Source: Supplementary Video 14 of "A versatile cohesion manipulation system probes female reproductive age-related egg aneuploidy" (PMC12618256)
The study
The authors engineered mice whose meiotic cohesin REC8 carries an FKBP12(F36V)-mClover3 tag, so that it can be degraded in live oocytes and eggs with the drug dTAG-13. They use this to study chromosome cohesion and other factors that may matter in egg ageing.

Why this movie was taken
It is one of four conditions combining DMSO or dTAG-13 with control IgG or CENP-A TRIM-Away. CENP-A is a centromeric histone H3 variant. This metaphase II-arrested egg, from a REC8-FKBP12(F36V)-mClover3 mouse, received DMSO (the solvent control, so REC8 was not targeted). It expressed TRIM21 and was microinjected with an anti-CENP-A antibody to target CENP-A for degradation. Single panel: chromatids are labelled with H2B-mScarlet (grey). Confocal stacks of about 40 µm, with sections 1.5 µm apart, were taken every 6 min; the printed clock runs from 0 to 240 min, with 0 being the start of imaging. Scale bar 10 µm.

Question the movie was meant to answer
How are the chromatids arranged over time in an egg where CENP-A is targeted but REC8 is not?

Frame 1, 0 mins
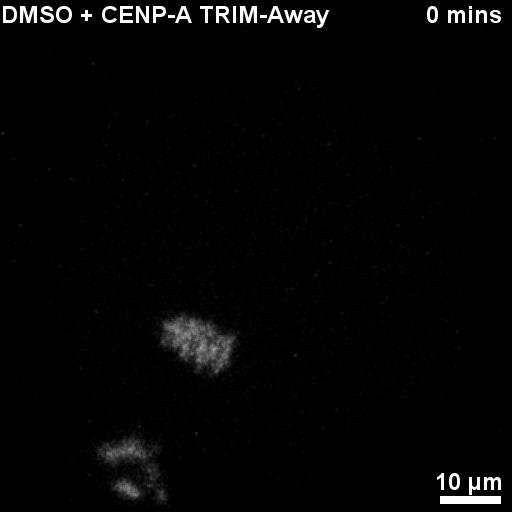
This mouse egg is arrested at metaphase II, when 20 chromosomes, each a pair of sister chromatids, are normally held at the equator of an acentriolar spindle. After anaphase I has removed arm cohesin, REC8 cohesin near the centromeres is what still holds sisters together. CENP-A nucleosomes mark each centromere and support the kinetochore, which binds spindle microtubules. Pulling from opposite poles, resisted by cohesin, creates the tension that keeps pairs aligned, while EMI2 restrains the APC/C and so keeps separase from cutting REC8 until fertilization.

Here, TRIM21 should recruit the proteasome machinery to antibody-bound CENP-A, while DMSO leaves REC8 untargeted. The test is whether targeting CENP-A alone disturbs alignment or lets sisters part. CENP-A in chromatin is very stable, and neither its loss nor REC8 is visible here, as only H2B-mScarlet is shown.

At the start the chromosomes are gathered in one compact plate, roughly 12 µm long and 7–8 µm wide, with no chromatids scattered away from it. Short streaks across its width are probably individual chromosomes lying along the spindle axis, but sister pairs cannot be resolved. The separate, irregular chromatin nearby is probably that of the first polar body, discarded at meiosis I, rather than chromatids lost from the plate.

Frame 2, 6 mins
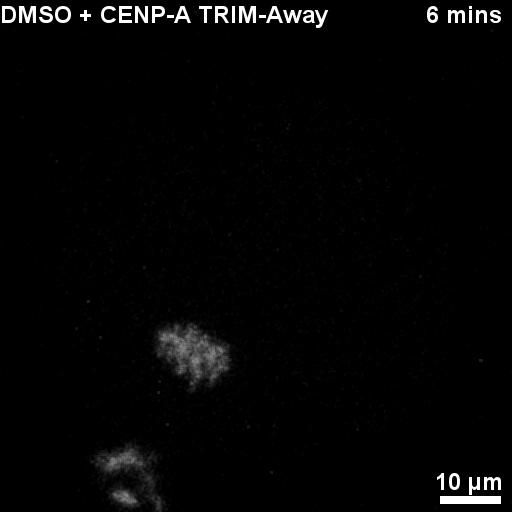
The chromosomes remain together as one plate six minutes on, so the spindle is still holding them near its equator and no chromatid has visibly left. The plate and the probable polar body chromatin shift together by 1–2 µm, so the egg as a whole moved and this is not chromosome transport along the spindle.

The plate's outline is slightly more uneven, with a few short chromatin tips extending on the side facing the polar body, all still continuous with the main mass. These are probably chromosome arms or whole chromosomes making small movements around the equator, as attached kinetochores commonly do, or a slight rotation of the spindle that shows the same chromosomes from another angle. Early loosening of kinetochore attachment is possible, but one interval cannot show it. There is no sign of the two-way separation expected if centromeric cohesion had failed, which fits with REC8 being untargeted here.

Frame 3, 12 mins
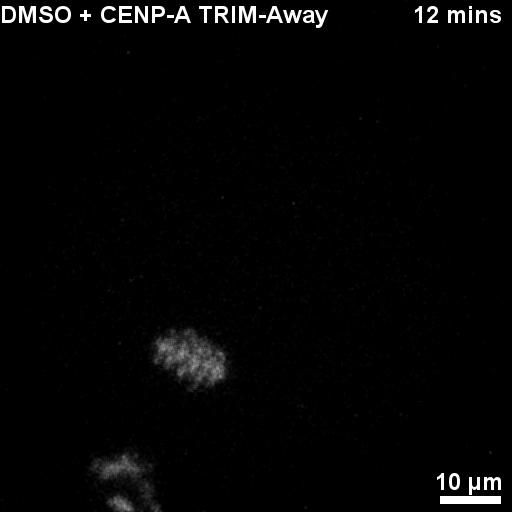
The chromosomes are still held together at the spindle equator, and the short tips that reached toward the polar body at 6 minutes have largely drawn back into the plate, leaving a more even oval with only a faint fringe on that side. This reversal weakens the idea of early attachment loosening, because chromosomes losing their grip would be expected to drift further rather than return. Small back-and-forth movements of attached chromosomes, or flexing of their arms, are the more likely cause, although a slight tilt of the spindle could give the same change in outline.

The plate keeps about the same length, and no chromatid has separated from it. Centromeric cohesion therefore shows no sign of failing, and enough kinetochore function seems to remain for alignment. How much CENP-A has actually been removed by now cannot be judged from H2B. The plate and the probable polar body chromatin again shift together, by slightly over 1 µm, consistent with slight drift of the whole egg.

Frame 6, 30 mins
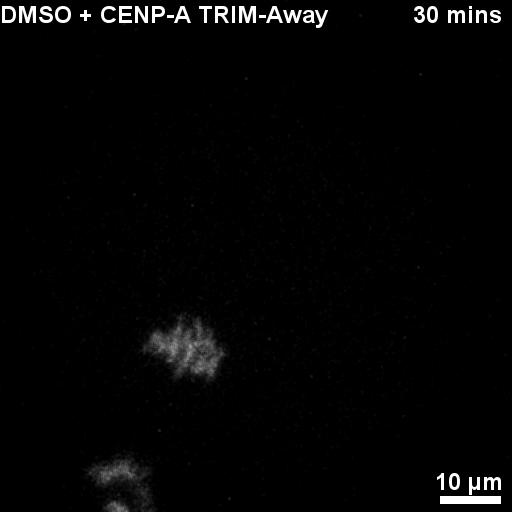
The metaphase plate is becoming less regular, but the chromosomes are still held together as one group. By 18 minutes the plate has narrowed at one end and become notched on the side facing the polar body. The taper persists through 24 minutes, and by 30 minutes short chromatin fingers project from both faces, most clearly away from the polar body. Because this builds over several time points, it reopens the possibility of loosening alignment that I played down at 12 minutes.

Weakened kinetochores could let some chromosomes sit off the equator, but turning of the spindle, which also reorients the plate slightly, could expose arms differently. The plate also moves about 2 µm farther from the probable polar body chromatin, so whole-egg drift alone no longer explains the motion; spindle movement or polar body movement is possible.

No chromatid has visibly detached, and the chromatin has not split into two groups. Widespread loss of centromeric cohesion is therefore not evident, although individual sister pairs remain unresolved.

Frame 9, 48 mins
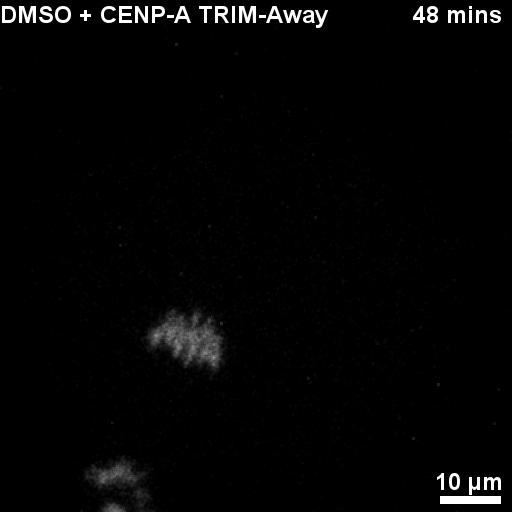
The spindle is still keeping the chromosomes in one group, and the irregularity seen at 30 minutes has not progressed to misalignment. The long fingers shorten by 36 minutes as the plate becomes a fuller oval. The plate then narrows into an oblique band by 42 minutes, and at 48 minutes shows parallel streaks with short teeth on both faces. That comb-like order suggests many chromosomes lie side by side along the spindle axis, as expected if attached sister kinetochores are still pulled toward opposite poles.

The 30-minute fingers therefore now look more like fluctuation than progressive loosening. Chromosome oscillation or a turning spindle could explain them, although the curved, tapered end persists and may be slightly less orderly.

Between 42 and 48 minutes the plate moves about 2 µm farther from the probable polar body chromatin, which stays nearly still, so the spindle probably shifted as a unit. No chromatid leaves the plate, consistent with intact centromeric cohesion; the extent of CENP-A loss remains unknown.

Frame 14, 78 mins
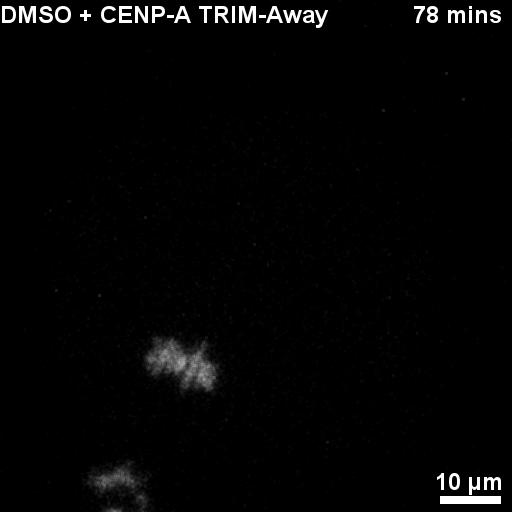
The chromosomes remain aligned as one group, with no sign of sisters separating, although the plate becomes constricted near its middle. The thin, curved end that I thought might be losing order at 48 minutes fills out by 60 minutes, and by 66 minutes the plate is a compact band of parallel streaks, so that end was not drifting away from the equator.

From 72 minutes notches deepen on both faces, leaving two connected lobes by 78 minutes, slightly offset along the presumed spindle axis, with a short finger beside the notch. The constriction probably lies between neighbouring chromosomes; lost cohesion should instead pull sisters toward opposite poles. Uneven kinetochore pulling or a bent or turning spindle could produce it, and weakening from CENP-A loss remains possible.

The plate also makes the longest excursion so far. It keeps moving away from the nearly still polar body chromatin until 60 minutes, when their centres are 26–27 µm apart, then comes back to about 22 µm by 78 minutes, roughly 3 µm of it in the last six. The spindle probably moved through the cytoplasm as a unit, since the chromosomes kept their places in the plate.

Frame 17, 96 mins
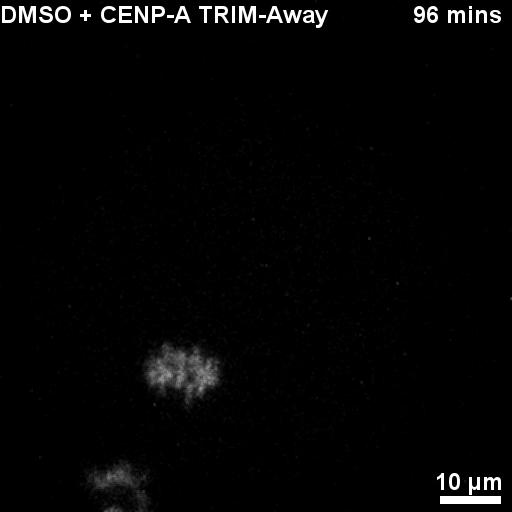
The spindle has kept the chromosomes in one group, and the two-lobed shape seen at 78 minutes proves temporary. By 84 minutes the notches are shallower, and by 90 minutes the offset between lobes is gone, leaving a nearly straight band. Over the same 12 minutes the plate's long axis turns by roughly 15–20° in view. This recovery argues against a group of chromosomes slipping lastingly off the equator; a bent or turning spindle, or brief uneven pulling, fits better.

Small excursions continue. Two short projections stand out at 90 minutes on the face away from the polar body, then become less distinct by 96 minutes as a finger extends about 2 µm from the opposite face. These are probably arms or chromosomes moving around the equator, though weaker kinetochore control after CENP-A targeting could contribute. The plate looks fuller and looser at 96 minutes, with a small gap inside, perhaps because the spindle has tilted.

No chromatid has visibly detached and no two-way separation appears, so the frames still give no evidence that centromeric cohesion is failing.

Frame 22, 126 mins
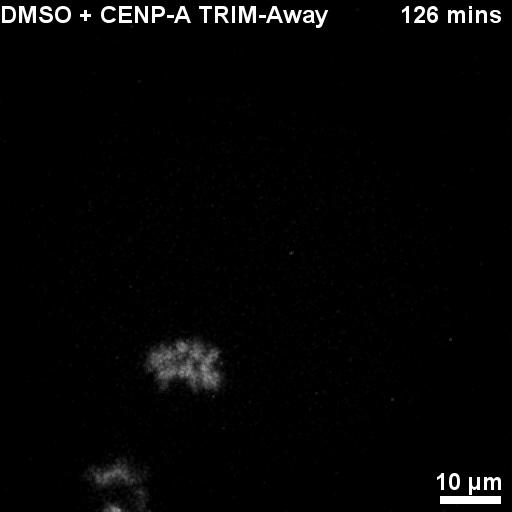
The spindle still holds all the visible chromosomes in one plate, which bends over this interval without breaking up. By 102 minutes the plate shows oblique parallel streaks separated by narrow gaps, so the small opening at 96 minutes was probably space between neighbouring chromosomes. The finger facing the polar body becomes part of the plate's sloping edge by 108 minutes, while a separate small knob appears on the same face near the other end and is still there at 126. On the opposite face, a short projection at 114 minutes is largely reabsorbed by 120, again fitting small movements of arms or attached chromosomes.

From 120 minutes the face toward the polar body becomes concave, and by 126 minutes the plate is a shallow arch, its middle set back about 2 µm from its two ends. The persistent knob forms one flank, so part of this shape is probably one arm or chromosome reaching out and not the whole plate bending. Spindle tilt or uneven kinetochore pulling after CENP-A targeting could add to it; two time points cannot separate these. The plate stays about 12–13 µm long and no chromatid leaves it, so cohesion shows no sign of failing two hours into imaging.

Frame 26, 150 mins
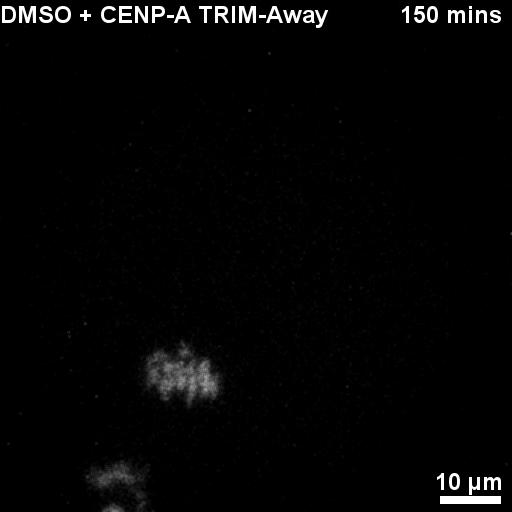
The spindle still keeps the chromosomes in one plate, but short chromatin projections now reach toward both poles. The arch I described at 126 minutes becomes shallower: its middle pushes out toward the polar body from 132 minutes, and at 150 the plate shows parallel streaks, probably chromosomes lying side by side along the spindle axis. Temporary bending or tilting therefore fits better than progressive loss of alignment. The small knob near one end of that face stands out on a thin stalk at 132 minutes, persists through 144, and is shorter by 150, so it has stayed tied to the plate for over 40 minutes.

From 144 minutes a peak grows near the middle of the face away from the polar body, and by 150 it is a small knob about 2 µm beyond the neighbouring edge, joined by dimmer chromatin. A finger nearby points the opposite way. These could be arms, or chromosomes slightly off the equator through weaker kinetochore control. Separating sisters cannot be excluded for one pair, but there is no plate-wide splitting, so most cohesion appears intact.

Between 138 and 144 minutes the plate moves about 1.5 µm toward the nearly still polar body chromatin, probably as the spindle shifts as a unit.

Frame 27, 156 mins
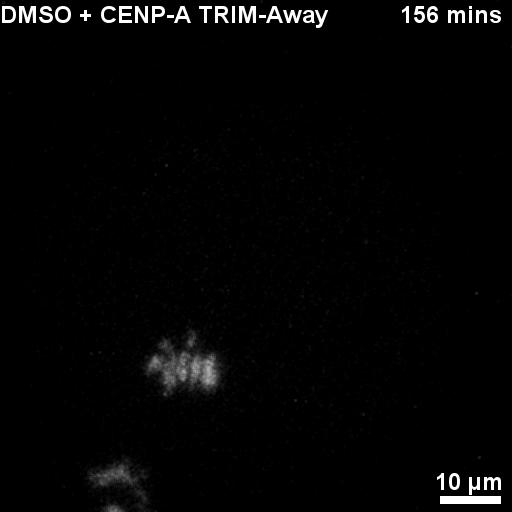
The spindle keeps most chromosomes aligned, but one small piece of chromatin now looks nearly detached on the side away from the polar body. The knob seen at 150 minutes is separated from the plate by a dim gap and sits slightly farther out relative to it, by less than about 1 µm. It is probably a chromosome off the equator, a single chromatid, or an arm whose link is too faint to see. The opposite finger has withdrawn, which weakens the idea that the two were sisters being pulled apart.

The remaining chromosomes form distinct parallel bars with clearer gaps, while a second projection and a partly separated end make one half less orderly. Weaker kinetochore control after CENP-A targeting could contribute, though spindle rotation could also expose these gaps. No plate-wide sister separation appears, so most cohesion seems intact.

The plate moves roughly 1.5 µm away from the nearly still polar body chromatin, probably with the spindle, reversing its earlier approach.

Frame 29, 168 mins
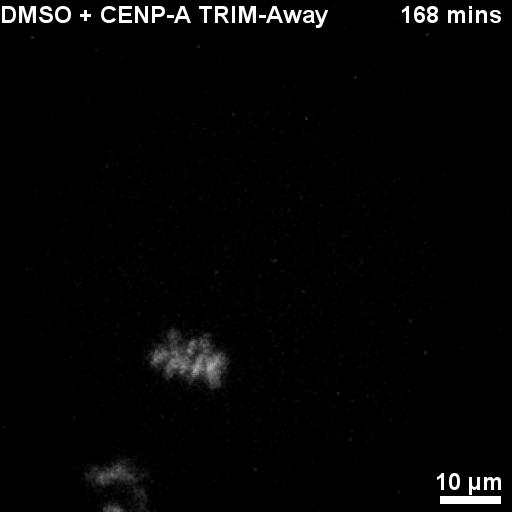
The nearly detached piece of chromatin regains a clear link to the plate, so the 156-minute gap was not a lasting escape. At 162 minutes its tip still stands about 6 µm from the plate's midline, but a brighter neck joins it to one of the parallel bars; by 168 it has come in by about 1 µm and sunk among low bumps along the face away from the polar body. It was therefore probably an arm, or a chromosome briefly off the equator and drawn back by its kinetochore microtubules; a freed chromatid would be less likely to return, though one pair cannot be resolved. On the opposite face, the small piece that has stood out near the other end since 108 minutes is dim and thinly joined at 162, then also withdraws by 168.

The bars slant by 162 minutes and the plate lies slightly oblique, while its centre moves about 1.5 µm farther from the nearly still polar body chromatin, mostly in the first six minutes. The spindle probably turned and shifted as a unit, which may also have changed which gaps are visible.

The edge remains ragged: a second projection persists, and one end extends a finger toward the polar body by 168 minutes. Weaker kinetochore control could contribute, but no two-way split appears, so most cohesion still seems intact.

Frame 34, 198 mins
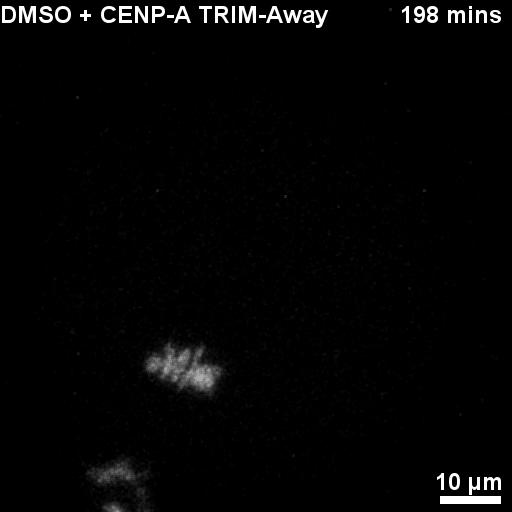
The spindle still holds the chromosomes in one plate after more than three hours, and the ragged edge seen at 168 minutes has not become lasting misalignment. The finger at the far end draws in and the low bumps even out by 174 minutes. The plate then tilts to its steepest by 180 minutes and partly swings back by 198, so the spindle probably turned and then reversed.

Thin projections keep coming and going. One reaches about 2–3 µm toward the polar body at 186 minutes and is largely gone by 192, as another stands out on the opposite face. By 198 minutes that second one is a slim bar continuous with the plate, among clearer parallel bars. These are probably arms or briefly off-equator chromosomes, and weaker kinetochore control remains possible.

No chromatid visibly escapes and no two-way split appears, so most centromeric cohesion and enough kinetochore attachment for alignment seem to persist. How much CENP-A remains is still unknown.

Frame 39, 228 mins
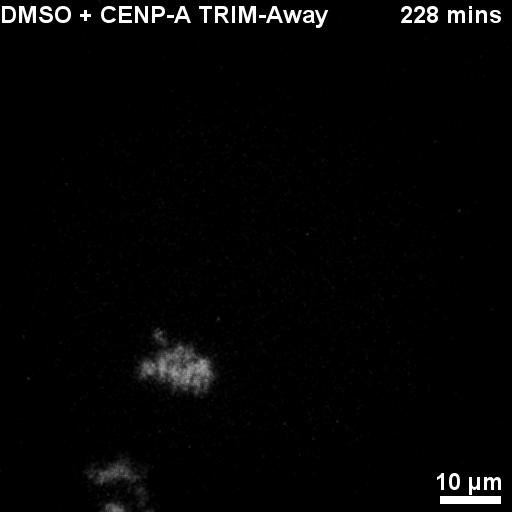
One small piece of chromatin has moved off the equator on the side away from the polar body, while the spindle keeps the rest in one plate. At 222 minutes it is only a bump at the plate's corner; by 228 its tip lies about 3–4 µm beyond the neighbouring edge, joined by a thin, very dim tail. This is the clearest excursion so far, and it developed mostly within six minutes. The part standing clear holds roughly 3% of the visible chromatin, less than the 5% expected of one whole chromosome among 20, so it is probably an arm or one chromatid and less likely a complete sister pair. A kinetochore pulled poleward could do this. No matching piece appears on the opposite face, so sister separation is not shown. The 156-minute knob returned, so this one may too. Weaker attachment after CENP-A targeting may contribute, but a similar small piece parts from the plate in the study's DMSO and control IgG egg, so CENP-A targeting is not needed for it.

Before that, the slim bar seen at 198 minutes merges into the plate and the parallel bars blur as the plate fills out, probably through spindle tilt. The plate's end lobe is set off by a notch at 228, but there is no plate-wide split, so most cohesion still appears intact.

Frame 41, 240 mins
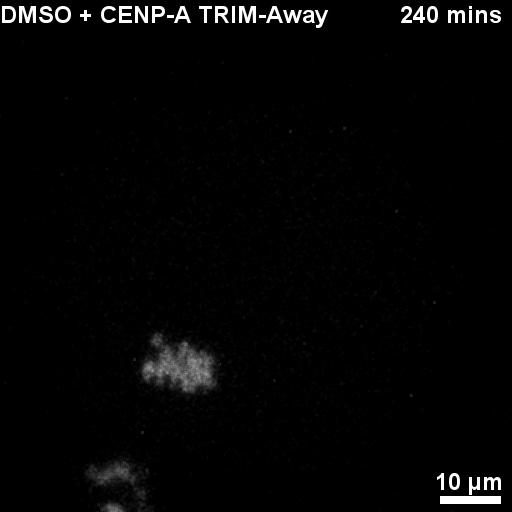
The off-equator piece comes partly back toward the plate but does not settle, so the excursion at 228 minutes has neither resolved nor progressed to escape. It retreats by nearly 2 µm by 234 minutes, then by 240 moves out again by about 0.7 µm as a rounded knob at the plate's corner. Its link to the neighbouring chromatin meanwhile becomes shorter and broader. A chromosome still held by its sister kinetochore, or an arm folding and extending, fits this better than a freed chromatid, although its fate is open when imaging ends.

The end lobe remains set off by a notch, and short teeth line both faces at 240 minutes. The equator is therefore a little ragged, perhaps through weaker kinetochore control, or because tilt separates neighbouring chromosomes. The study's DMSO and control IgG egg has an equally ragged plate, so raggedness alone does not report CENP-A loss.

Over four hours this egg shows temporary excursions but no lasting scatter or two-way separation. Targeting CENP-A without targeting REC8 therefore did not visibly dismantle alignment here, as expected if cohesion stays largely intact; actual CENP-A loss and single sister pairs cannot be judged from H2B-mScarlet.

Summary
In a metaphase II egg, spindle microtubules pull sister kinetochores toward opposite poles, while centromeric REC8 cohesin holds the sisters together. That balance keeps chromosomes at the equator. Here, with REC8 untargeted and CENP-A targeted, the chromosomes start at 0 min as one compact plate about 12–13 µm long and remain one main plate to 240 min.

The plate's edges are restless. Fingers project from both faces at 30 min and then shorten. The plate becomes two connected lobes at 78 min, which merge by 90 min as the plate turns, and arches at 126 min before partly straightening by 150 min. A small knob faces the polar body from 108 min and withdraws by 168 min. On the other face, a knob looks nearly detached at 156 min, regains its link at 162 min and sinks back by 168 min. At 228 min a small piece reaches 3–4 µm beyond the plate's edge; it retreats by 234 min, moves slightly out again and is still a knob at 240 min. These changes probably combine chromosome or arm movements with spindle tilting. No two-way separation is visible, consistent with most cohesion holding.

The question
In this egg, the chromatids stay in one aligned but slightly ragged plate for four hours when CENP-A is targeted and REC8 is not. The 0, 126 and 240 min frames show persistent alignment. The 30 and 168 min frames show irregular edges, and the 240 min frame shows one unresolved off-equator knob.

The companion movies, one egg each, help to place this. The DMSO and control IgG egg has notches, lobes and a small separated piece at 228 min, and a DMSO-only egg has pieces that leave the plate near 65–105 min and return, so this raggedness is not specific to CENP-A targeting. The dTAG-13 and control IgG egg also keeps one main plate. In the dTAG-13 and CENP-A egg, by contrast, chromatin pieces part from the plate from roughly 115 min and lie well away on both sides by 180 min. Scattering of that kind would have been seen here and is absent. The movie therefore answers the question clearly for overall arrangement, but only partly for individual chromatids, because sister pairs are not resolved and neither CENP-A nor REC8 is visible.

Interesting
First, excursions usually return. They occur on both faces, though the two clearest, at 150–162 and 228–240 min, are on the face away from the polar body. Since control eggs show excursions at least as large, ordinary pulling on single chromosomes or arms explains them as well as weakened kinetochores do. Confidence is moderate that they are normal behaviour, low for any bias. Tracking labelled kinetochores in many eggs of all four conditions would test this.

Second, the plate repeatedly shifts and tilts. Its distance from the nearly still polar body chromatin starts near 22 µm, peaks at 26–27 µm at 60 min, is back to about 22 µm by 78 min and ends near 20.6 µm. The spindle may be tethered yet mobile; mouse oocytes, which lack centrosomes, are known to position their spindle with actin and a soft cortex (PMC4725770). Confidence is moderate for movement, low for tethering. Imaging spindle and cortical actin, then perturbing actin, would test it.

Third, alignment survives CENP-A targeting. In mouse oocytes, the same method applied before meiosis I removed 76–84% of CENP-A and disturbed chromosome alignment and segregation without changing REC8 levels (PMC13679647). In mitosis, cells tolerate transient CENP-A depletion for a cycle (PMC9203049). Perhaps kinetochores already attached at metaphase II, with sisters held by cohesin, resist a weakening that matters more while attachments are being built, or once REC8 is also lost. Incomplete degradation is equally possible, so confidence is low. Quantifying CENP-A, CENP-C and outer kinetochore proteins in the same eggs, with cold-stable microtubules, would distinguish them.

